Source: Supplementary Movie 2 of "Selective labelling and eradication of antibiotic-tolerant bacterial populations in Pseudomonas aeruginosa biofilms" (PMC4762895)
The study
The authors grow Pseudomonas aeruginosa biofilms in flow chambers, treat them with the antibiotic colistin, and study how the cells in the biofilm respond.

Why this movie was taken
It is part of the basic description of a biofilm during colistin exposure. A 72 h old wild-type PAO1 biofilm, tagged with GFP (green), was treated with 10 µg/ml colistin and imaged by confocal microscopy. Propidium iodide (red) stains dead cells; live cells appear green, dead cells red or yellow (red plus green). The single panel is a 3D rendering seen from the side, inside a white bounding box. The caption gives 2 to 20 h of treatment; the file has 150 frames but only about 5 distinct images. Scale bar 10 µm.

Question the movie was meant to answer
How do the green and red signals change during colistin treatment, if at all, and where in the biofilm?

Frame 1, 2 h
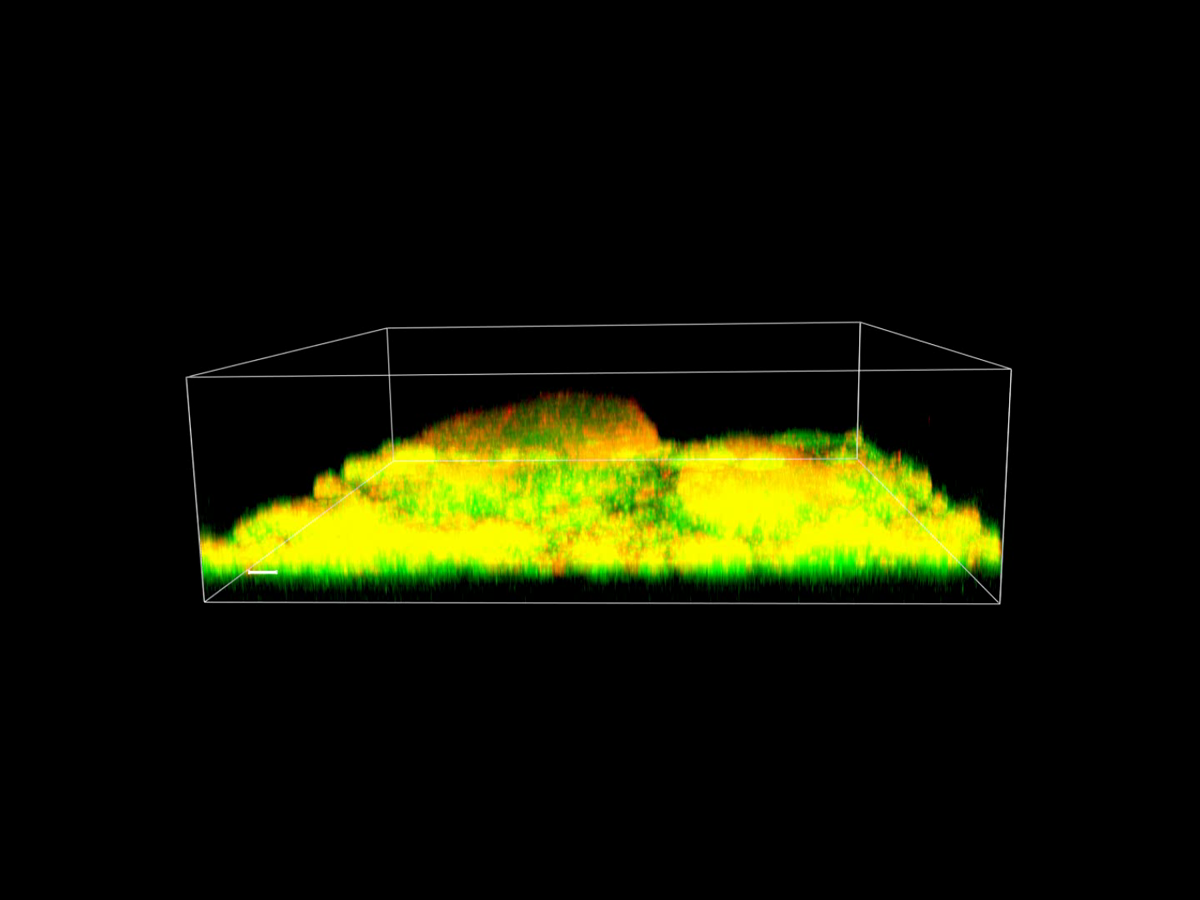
This is a three-day-old Pseudomonas aeruginosa community: densely packed rods held to glass by a self-made matrix of polysaccharide, protein and extracellular DNA. A low carpet of small colonies surrounds a tall mound, roughly 35 to 40 µm high, and a lower mound nearer to us. Nutrients and oxygen arrive from the medium flowing over it, so in such biofilms the outer cells are usually the most active and the deeper ones starved and slow. Colistin, a cationic lipopeptide, binds lipid A, displaces the divalent cations that bridge the lipopolysaccharide, and then permeabilises both membranes. Unlike many antibiotics, it can kill slow-growing cells. The experiment asks which cells lose membrane integrity, where, and whether any population holds out.

After 2 h, many cells have probably been breached while retaining GFP, and the exposed surfaces look most affected. Propidium iodide is strong on the near face of the lower mound and along the thin outer rim of the tall mound's crest, where cells meet the drug first. GFP still dominates in the tall mound's body, in the valley between the mounds and in the low colonies toward the far edge. We look across the biofilm from only slightly above, so each line of sight crosses many cells and overlap can superimpose live and dead neighbours. Seen from above, in the companion movie of what appears to be the same field, about two-thirds of the area is still GFP-dominant. The GFP fringe below the front cells is probably axial blur, and propidium iodide can also stain matrix DNA. Without an untreated frame, I can't say how much death preceded colistin.

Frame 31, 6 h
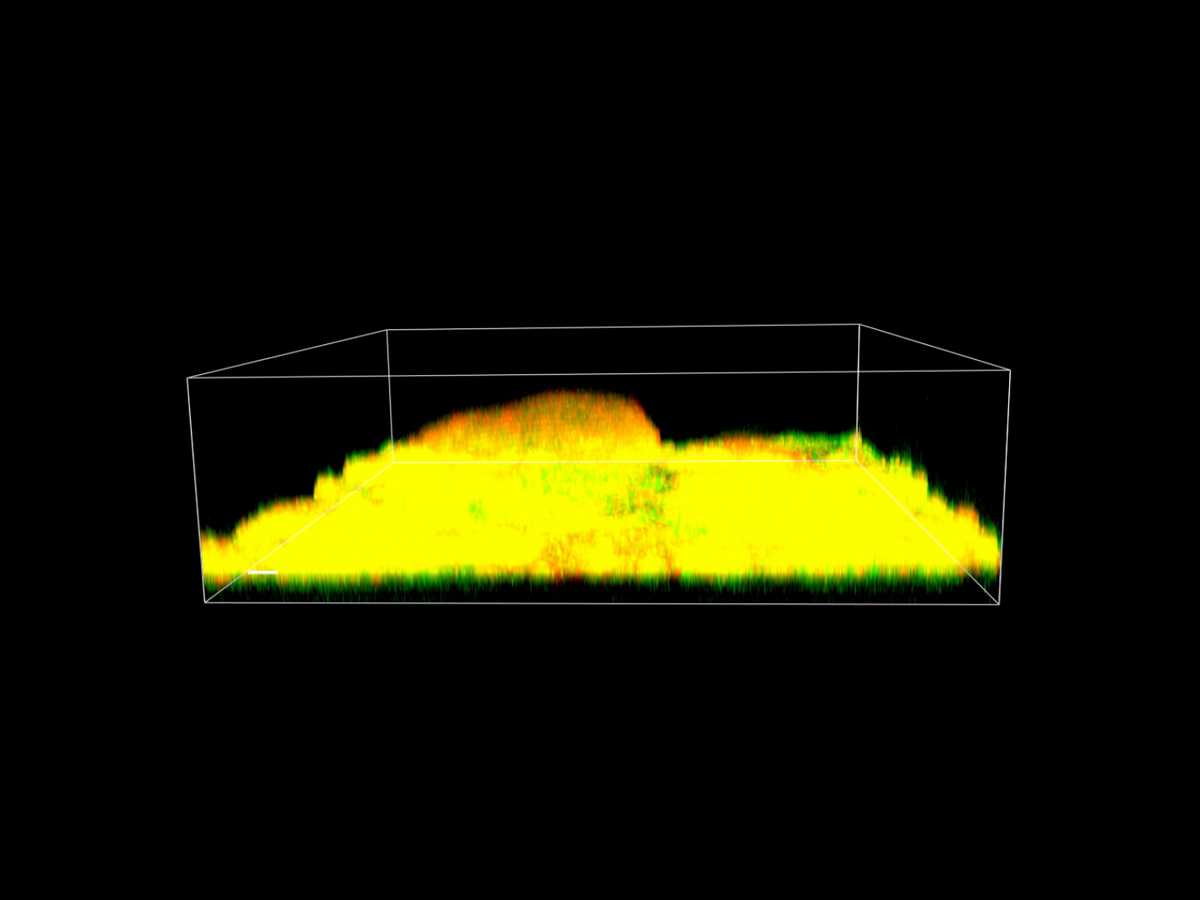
Membrane damage has spread from the mounds' exposed surfaces into the cells that looked most intact at 2 h. In the tall mound's body propidium iodide now almost matches GFP, and GFP-dominant cells are left mainly as small patches there, in the valley between the mounds and in the low colonies toward the far edge, beyond the lower mound. The tall crest has filled strongly with propidium iodide, which now exceeds GFP over most of it. Below the front cells the dye has advanced toward the glass, but a thin GFP-dominant fringe, probably mostly blur, remains.

Over a few tens of micrometres a molecule as small as colistin would diffuse within minutes if nothing held it. A delay of hours therefore suggests binding on the way in, by anionic extracellular DNA and lipopolysaccharide, or slower membrane failure in some cells; gradual dye entry could add to it. In other flow-chamber biofilms colistin killed inner cells, so penetration was not limiting there (PMC3572637). GFP has not drained away and looks stronger across the field, most measurably in the unsaturated crest, where it nearly doubles. Pores may admit the small dye while holding back the much larger protein, although so general a rise could also come from acquisition, display or channel bleed-through. Saturation hides any live cells mixed in. The mounds keep their outline, so the matrix holds the damaged cells in place, without visible detachment.

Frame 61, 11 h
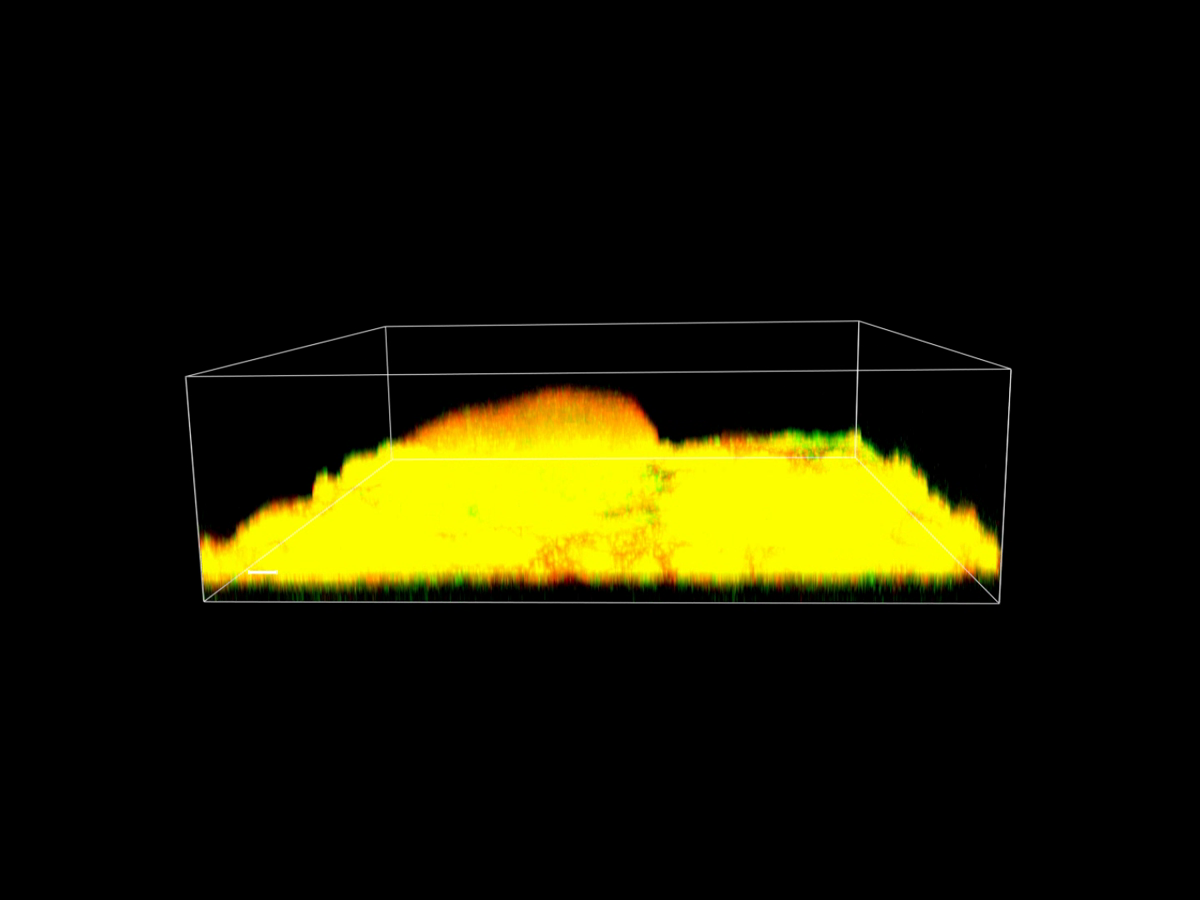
Colistin damage now looks close to complete along most lines of sight through the mounds. The cells in the tall mound's body and in the valley between the mounds that were still GFP-dominant at 6 h have nearly all become double-positive, so most were probably late casualties rather than survivors. The tall crest has gained more propidium iodide, evenly enough to erase much of its mottling. The fringe below the front cells is no longer GFP-dominant: its GFP has not fallen, but propidium iodide has overtaken it.

A GFP-dominant strip persists on the skyline beyond the lower mound, in low colonies toward the far edge of the field, so these are the best visible candidates for a tolerant group. In other P. aeruginosa flow-chamber biofilms, metabolically active cells on mushroom caps survive colistin, with help from pmr-dependent aminoarabinose on lipid A and from efflux pumps (PMC3572637). This strip is not such a cap, and whether the same defences act here is a guess.

Thread-like zones low between the mounds now look propidium-iodide-dominant. They were already poorer in GFP at 2 h and match thin biofilm between colonies near the front, so sparse cells plus dye loading explain most of the pattern; stained extracellular DNA is possible. The mounds still hold their shape, so killing is not dismantling the matrix.

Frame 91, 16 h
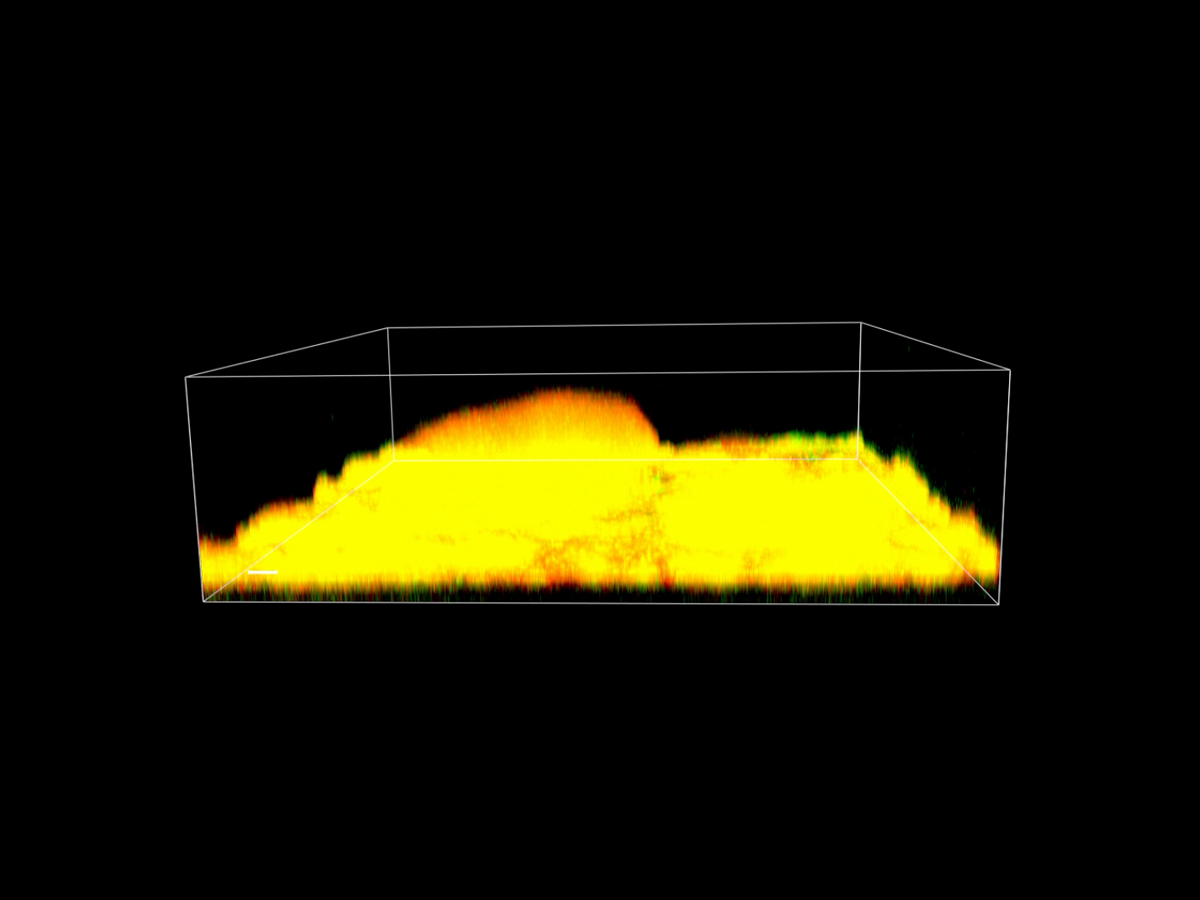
Membrane failure is now reaching the cells I had picked out as possible survivors, though visible change is slower than before because most of the field is already double-positive and saturated. In the low colonies on the skyline beyond the lower mound, the GFP-dominant strip has thinned and broken up as propidium iodide reaches more of it, leaving a narrow outer rim and a few small patches. Many of its cells were therefore probably delayed casualties, which weakens the case for the whole strip being tolerant.

The remaining rim may still hold live cells, but edge blur in a bright GFP channel could look the same. No GFP-dominant area has expanded, so any survivors are not visibly regrowing under colistin; the far side of the tall mound is hidden from this view.

The lowest cells and the blurred fringe beneath them have gained propidium iodide faster than GFP. The tall crest has hardly changed, with only slightly more propidium iodide and steady GFP, so its dye uptake is probably nearing its limit or the top of the display range. The mounds keep their outline: the matrix is still holding the damaged cells together.

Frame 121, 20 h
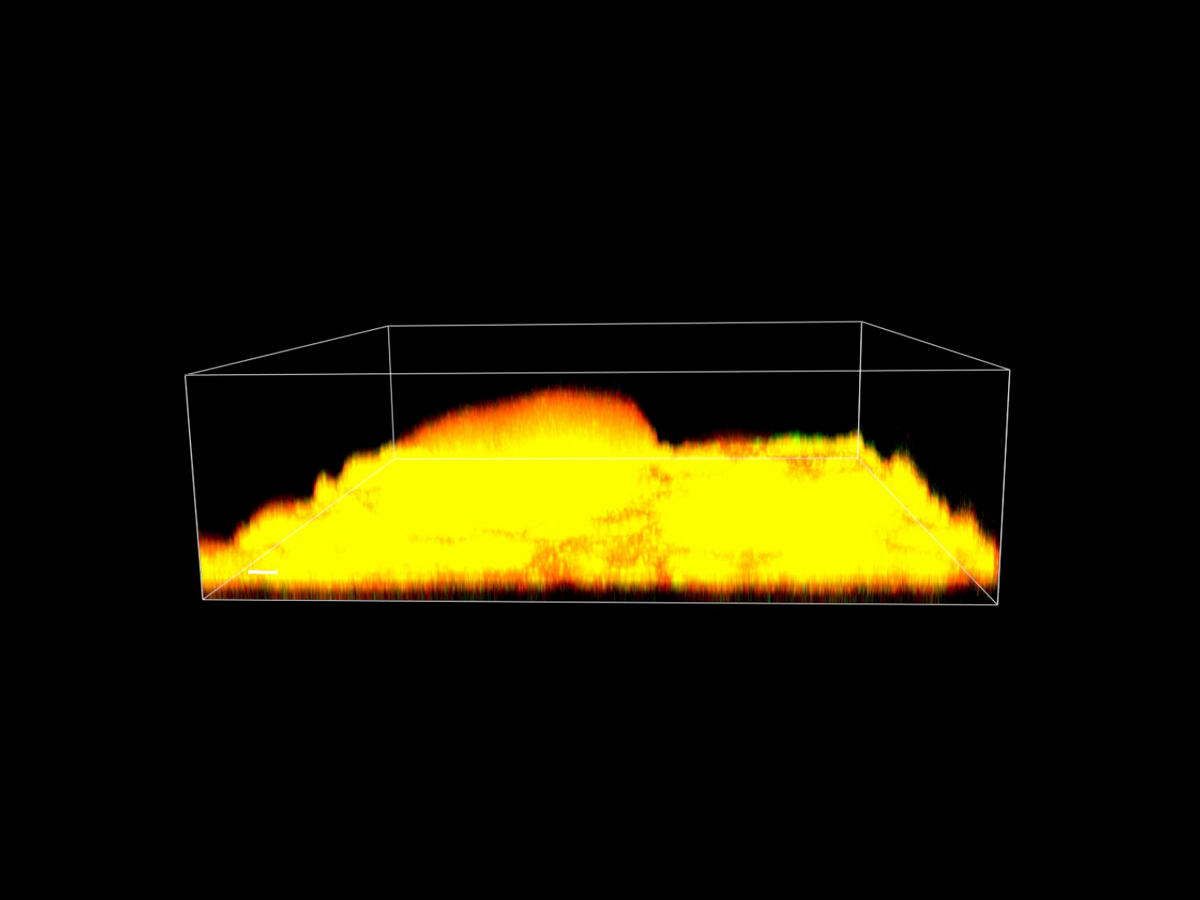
Propidium iodide now dominates the biofilm's outer edges, while the mounds' bodies stay double-positive. In the low colonies beyond the lower mound, most of the GFP-dominant rim has given way to propidium iodide. The colonies along the sides of the field and the fringe below the front cells have shifted the same way, so most of those cells were probably also delayed casualties.

The outer part of the tall crest has become more propidium-iodide-dominant, because its GFP has fallen by nearly a fifth while propidium iodide rose only slightly; GFP in the lower crest is unchanged. I suspect breached surface cells are starting to lose GFP by leakage or proteolysis, with flow carrying the protein away. Bleaching could contribute but should not spare the zone below, and saturation would hide similar loss deeper down.

Small GFP-dominant patches remain on the skyline beyond the lower mound, the last candidates for tolerant cells visible here. They have not expanded, so 20 h of colistin has brought no visible regrowth, though survivors could be masked by the mounds in front of them or by saturation. The mounds keep their shape: killing the cells has not dissolved the matrix.

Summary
Cells in a mature *Pseudomonas aeruginosa* biofilm are glued together by matrix, so colistin must cross a crowded, drug-binding mass before it can open their membranes. By 2 h, propidium iodide is already strong on exposed surfaces, such as the near face of the lower mound and the thin rim of the tall one. GFP still dominates in the tall mound's body, in the valley between the mounds and in low colonies toward the far edge. By 6 h the mounds' bodies are mostly double-positive, and by 11 h nearly all lines of sight through them are. Those cells were probably late casualties, through drug binding, slower membrane failure or slow dye entry.

From 11 to 20 h, visible change is confined mainly to the edges. The low colonies beyond the lower mound, those along the sides of the field and the blurred fringe below the front cells all shift toward propidium iodide, and the tall crest's outer part loses GFP between 16 and 20 h. Only small GFP-dominant patches remain on the skyline, without visible expansion. The mounds keep their shape, so the matrix apparently holds together after most of its cells are breached.

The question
The movie answers this partly. Propidium iodide appears first at the mounds' exposed surfaces, fills their bodies between 2 and 11 h, and then overtakes GFP in the low colonies at the edges (11 to 20 h). GFP does not disappear: it brightens across the field between 2 and 6 h, persists in the mounds' bodies, and falls by nearly a fifth in the upper crest after 16 h. The companion view from above, apparently of the same field, agrees: GFP-dominant area falls from about 67% at 2 h to 42, 23, 9 and 1%, and the tall mound's rim stains before its centre.

Membrane damage is clearly widespread, but survival is not measured. We look from only about 10° above the glass, so mounds hide what lies behind them and projection mixes depths. Saturation can hide live cells, retained GFP does not prove life, and propidium iodide also stains matrix DNA. One biofilm, without an untreated control, cannot isolate colistin's effect.

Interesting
1. The side view misses the most telling late survivors. From above, one of the last GFP-dominant spots at 16 and 20 h hugs the far left flank of the tall mound, and in the 24 to 34 h companion movies GFP-only clusters grow at about the same place and in other gaps beside dead mounds. Elsewhere, active cells on mushroom caps tolerated colistin, with *pmr* induction and efflux (PMC3572637); here the caps became double-positive. High confidence in the place, low in the cause. Test with a *pmr* reporter, *pmr* and *mexAB-oprM* mutants, and cell tracking from 16 to 34 h.

2. GFP brightens while propidium iodide rises between 2 and 6 h, in the crest and across the field. Display gain or bleed-through are the plainest causes. GFP also needs oxygen to mature (PMC10623331), so dying cells that stop respiring might let oxygen in and mature stored protein. Low confidence. Test with fixed, unsaturated settings, a propidium-iodide-only control and an oxygen sensor.

3. Thread-like zones low between the mounds are GFP-poor from 2 h and become propidium-iodide-dominant. From above they match thin biofilm between colonies. They lose some GFP after 6 h, so sparse cells, leakage and extracellular DNA could all contribute. Moderate confidence in the place, low in the make-up. Test with DNase and an impermeant DNA dye before colistin.

